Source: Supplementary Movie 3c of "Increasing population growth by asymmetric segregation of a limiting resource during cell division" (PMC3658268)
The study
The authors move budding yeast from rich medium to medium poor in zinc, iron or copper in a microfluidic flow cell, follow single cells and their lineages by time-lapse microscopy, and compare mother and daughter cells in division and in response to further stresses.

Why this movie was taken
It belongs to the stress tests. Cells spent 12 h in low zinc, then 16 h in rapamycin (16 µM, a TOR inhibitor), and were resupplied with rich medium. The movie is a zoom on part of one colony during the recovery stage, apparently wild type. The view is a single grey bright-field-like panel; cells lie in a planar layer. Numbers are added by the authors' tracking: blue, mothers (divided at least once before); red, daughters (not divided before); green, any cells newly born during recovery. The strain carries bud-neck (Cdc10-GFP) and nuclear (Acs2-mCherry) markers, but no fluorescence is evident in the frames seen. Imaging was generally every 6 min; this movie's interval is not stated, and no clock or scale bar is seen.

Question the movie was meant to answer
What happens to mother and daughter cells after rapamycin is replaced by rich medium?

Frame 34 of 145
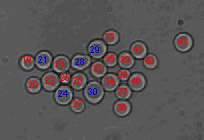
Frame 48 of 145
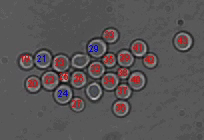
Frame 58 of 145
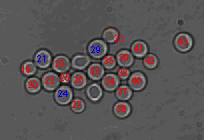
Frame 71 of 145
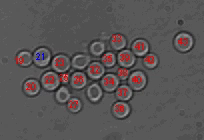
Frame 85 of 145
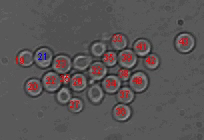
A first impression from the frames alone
Delayed, single-step collapse during recovery, in two waves: mothers before visible budding, daughters during it. Seen: cells stay full-sized for a long time in rich medium, then shrink within about one frame and do not reswell. Four mothers fail at about frames 34 to 68. Daughters fail only from about frame 101. Established: sudden irreversible volume loss fits membrane failure and lost turgor. Inference: the lethal step comes during recovery, so returning growth demand may break cells that survived the stress. The second wave may mean daughters carry the same defect with a longer fuse. Damage already done in rapamycin is the main alternative.

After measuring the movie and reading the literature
Yeast burst after drug removal, larger cells sooner
After rapamycin was replaced by rich medium, 4 of 5 mother yeast cells and, much later, 3 of 18 daughter cells in one colony suddenly burst; larger cells were at more risk, but what makes them burst was not tested.

The tests that would name a cause are missing: no cells were kept in rapamycin, and no membrane dye or osmotic support was used. What can be described is how and when cells collapse in one colony.

After rich medium returned, 4 of 5 mothers collapsed one at a time, at frames 34, 45, 59 and 68, and 3 of 18 daughters at frames 101, 120 and 138. Six of the seven lost about 2 pixels of radius in a single step; daughter 34 shrank in a step and then further. None reswelled. Debris is visible in two of seven, with a neighbour pushed aside in one; a numerical check for debris was inconclusive. The pale remains differ from the bright shrunken dead cells of the salt movie. Rupture is the best reading; which layer fails is unknown.

Two corrections to the first reading. 'Daughters' 34 and 38 are one cell and its bud, joined by a neck with no nucleus in the bud, and collapse together. And the two waves belong to this zoom: in the authors' whole field mothers die over about 5 to 18 hours, overlapping daughter budding.

The paper already reports the mother deaths, plots them and shows this colony. Its 5 and 8 hour panels show that all three arrowed mothers kept a nuclear marker before collapse, so for them collapse is unlikely to be a late sign of older death. Renewed growth as the cause is not supported by speed of growth: bursters enlarged no faster than survivors, and two were nearly flat. Drug damage with a slow fuse remains as likely. Failed budding, the authors' suggestion, fits 34, but no neck is seen on the mothers at 5 hours.

I did not find a link to size in the paper, though it shows mothers are larger. Early radius separates bursters from survivors (AUC 0.91), and an association remains when mothers and daughters are tested within their own kind (two-sided p=0.014). This was chosen after looking and has limits: daughters alone give p=0.04 to 0.14, the two largest daughters survive, order among bursters of one kind is not significant, mothers burst before daughters of like size, and survivors later reach the same size unharmed. Oversized arrested yeast are known to function poorly, but not by bursting in the passages I read.

Burst daughters keep their red numbers while burst mothers lose theirs. The 11% daughter loss bar shows the authors did count some.

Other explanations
1. Damage laid down in rapamycin, running out regardless of resupply: about 45%. No no-resupply control; compatible with intact nuclei at 5 h.
2. Late sign of earlier death: about 10%. Against: nuclear marker in 3 of 3 arrowed mothers beforehand, and enlargement in most bursters; 24 and 34 barely enlarged.
3. Failed budding, the authors' suggestion (neck rings 'not shown'): about 30%, overlaps the main reading. For: 34 collapses with its long-arrested bud. Against: no neck visible on the mothers in the 5 h panel.
4. Size is only a stand-in for being a mother: about 40%. Against: stratified test p=0.014. For: at r 7.7-9 px, 2 of 3 mothers burst (59, 68) and 2 of 5 daughters (101, 138), so mothers still go first; order within each kind is not significant.
5. Drift, focus, splice or tracking artefact: under 3%. Collapses are local, at different frames; the largest whole-frame changes (frames 72-73) match none.
6. Phototoxicity: about 5%, untested.

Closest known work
PMC3658268 (source, opened): nearest, same event and colony. Left as new: dated late bursts of 3 of 18 daughters, and the post hoc size association.
PMC6386581 (opened): budding yeast grown too large in arrest have diluted cytoplasm and cell-cycle delays; low rapamycin dilutes cytoplasm in small cells. Same: large size after arrest is harmful. Differs: passages read report no bursting on recovery.
PMC8703914 (opened): yeast lacking wall sensor Wsc1 lose wall and membrane integrity, often with a small bud, rescued by osmotic support. Differs: mutants, no rapamycin.
PMC3470973 (opened): rapamycin raises wall-integrity (Slt2) signalling in wild type. Differs: no single-cell recovery.
PMC6763471 (not opened, abstract): model of turgor, wall and yeast size; a lead only.
Searches found no size-linked bursting after rapamycin; they cover titles and abstracts only.

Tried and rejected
Faster growth before collapse as a warning sign: none (rank 2-11 of 13). An absolute critical size: rejected, survivors grow as large. Strict largest-first order: withdrawn, within-kind order p=0.17 and 0.5. 34 and 38 as two deaths: rejected. Movie 3a as the same death: rejected on brightness. Debris by halo variation: inconclusive. A uniform clock from Fig 7D: inconsistent. Brightening of 42 at frame 121: not counted; it follows 41's burst next door and the cell persists. First radius tracker failed on small crowded cells and was replaced; the second loses 19 and 33 after about frame 47-58.

